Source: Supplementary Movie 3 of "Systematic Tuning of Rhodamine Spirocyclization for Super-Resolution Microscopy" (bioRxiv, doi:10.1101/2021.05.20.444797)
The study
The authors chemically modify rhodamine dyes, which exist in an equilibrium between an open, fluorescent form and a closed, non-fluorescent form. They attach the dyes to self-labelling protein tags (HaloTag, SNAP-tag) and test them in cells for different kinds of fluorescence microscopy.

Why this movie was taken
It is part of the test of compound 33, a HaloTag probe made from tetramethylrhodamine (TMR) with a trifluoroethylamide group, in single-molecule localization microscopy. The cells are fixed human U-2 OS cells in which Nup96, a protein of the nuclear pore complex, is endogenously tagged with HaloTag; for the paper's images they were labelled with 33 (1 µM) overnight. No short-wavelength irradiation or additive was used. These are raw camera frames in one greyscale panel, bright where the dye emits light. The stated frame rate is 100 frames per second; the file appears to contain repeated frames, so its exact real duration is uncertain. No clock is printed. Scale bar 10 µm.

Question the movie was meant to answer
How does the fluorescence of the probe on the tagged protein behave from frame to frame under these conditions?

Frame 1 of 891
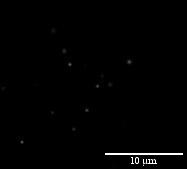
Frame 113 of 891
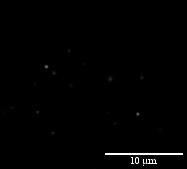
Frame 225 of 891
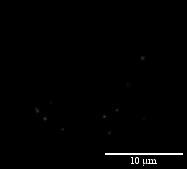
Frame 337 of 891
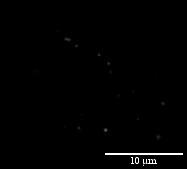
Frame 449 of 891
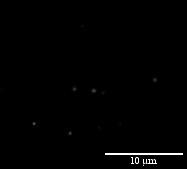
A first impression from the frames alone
Repeat firing at the same sites is about as frequent as expected if independent Nup96 copies open once each in shared pores, so reopening of one dye may not be needed. The notes measured that about 53% of clear bursts share a site within 0.1 µm with another at a different time, against 17% for shuffled positions, with little dependence on delay. They left the mechanism open. The 17% chance level in an oval of about 264 µm² implies roughly 1,500 clear bursts. Spread at random over about 1,500 pores on one nuclear face (half the literature value quoted in the notes), this gives about one burst per pore, so about 60% would share a pore. That is close to the observed 53%. Lack of dependence on delay also fits different copies taking turns, whereas rapid reopening of one dye would add repeats at short delays. If this holds, the repeat fraction is a diffraction-limited readout of pore number from only a few seconds of raw frames. The calculation is rough: pore number, localization error and the detection threshold are assumptions.

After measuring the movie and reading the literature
Pore-sharing explains most, not all, repeat flashes
In the one nucleus tested, most repeat flashes at a spot fit different copies of Nup96 around the same nuclear pore, but about 79 of 994 fitted within-pore repeat pairs land too exactly on an earlier flash, probably because the same dye lit up again.

The decisive tests, labelling at one dye per pore and a second nucleus labelled with 33, could not be run. Everything below concerns one nucleus.

Each nuclear pore carries up to 32 Nup96 copies on a ring about 107 nm wide (established knowledge). A spot that flashes twice may be two copies taking turns, or one dye reopening. The first reader argued that copies opening once each would account for the repeats.

The observation holds. I localized 2817 bursts inside the nucleus. Among 1442 bright ones, 57% share a site within 0.1 µm with another, against 16% for uniform positions. The figure is 73% when dim bursts are included. Dependence on delay is weak but not absent: close pairs are in excess at 11-25 kept frames, 55 against 38.7 expected.

The repeat fraction cannot decide the mechanism. Simulated pores gave 0.64 whether dyes opened once or reopened, and the measured value is 0.639. That simulation used 4.5 pores per µm²; the 3.5 estimated by eye from Fig. 6i would give about 0.72.

Distance is more informative. Pair distances follow the 107 nm ring, so different copies are the main source, about 915 of 994 fitted pairs. The remaining 79 (0.079 +/- 0.014) form a tight excess that once-only simulations do not produce, returning below 1%. At the bright threshold, chi-square falls from 58 to 19 for 30 bins, even though the alternative was allowed to place a whole corner at one point in a separate fit. Split by delay, two of four windows give weak support.

Outside the nucleus, 13 pairs at 9 sites lie within 25 nm, chance 0.08; 7 of 9 sites are isolated. Against a single-dye reading, pairs there also exceed chance out to 150 nm, so some emitters are clustered. The reader's example has two bursts about 2 nm apart, which favours one dye or one corner.

Fits give an effective pore number of about 1100-1750, against roughly 900 by eye. It is a factor-of-two readout, not calibrated.

What is seen is a ring-scaled majority and a tight minority; that the minority is one dye reopening is inferred. The paper shows rings but gives no repeat statistics in the passages read. Reblinking is well known for related dyes, nearest in PMC13167466. The result is an ordinary, quantified case. Movie 1 is too sparse to repeat it.

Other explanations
A. Strict once-only opening: 5%. For: simulation gives the same repeat fraction (0.640 once-only, 0.641 reopening), so that number cannot decide. Against: the tight distance excess and off-nuclear repeats.
B. Same-dye reopening as the main source: 2%. Against: most pairs have ring-sized offsets, far above localization error.
C. Artefact: 5%. Double fits removed; gaps >=6 kept frames; pair vectors modulo one pixel flat; no clear drift. Against dismissal: mild pixel-phase bias in x and movie compression remain.
D. Tight groups of distinct dyes (aggregates, correlated labelling within a corner): 10% as the main cause of the tight excess. For: off-nuclear pairs exceed chance out to 150 nm. Against: coincident corner copies do not absorb the excess in the fits.

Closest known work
Nearest, opened in passages: PMC13167466, spontaneously blinking HaloTag dyes in fixed cells; blinks per molecule and off-times measured with sparse labelling. Same: reopening of such dyes. Differs: far-red dyes, and no pore pair-distance fit in the passages read. It is later than the source.
PMC7536177 (passages opened): single-dye reblinking separated from clustering with Ripley's K and simulations. Differs: PALM labels, membrane proteins.
PMC9710618 (passages opened): blinks per dye and protomer fractions learned together. Differs: counts, not distances; DNA nanostructures.
PMC12291151, PMC10432550: abstracts only. PMC6768092: unavailable, so its content is untested.
Left as new: only the estimate for compound 33 in this one nucleus.

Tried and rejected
Lag test alone: cannot separate mechanisms, since reopening slower than the movie is also flat. Repeat fraction alone: equal with and without reopening; it tracks pore density (once-only 0.715, 0.640, 0.553 at 3.5, 4.5, 6 pores per µm²). The density guessed by eye from Fig. 6i (about 3.5) predicts 0.715, not the measured 0.639, so pore-number agreement is only rough. Double fits first inflated the fraction (0.607, then 0.568). First localization script returned nothing. Figure files were not in the sandbox, so no computed registration.

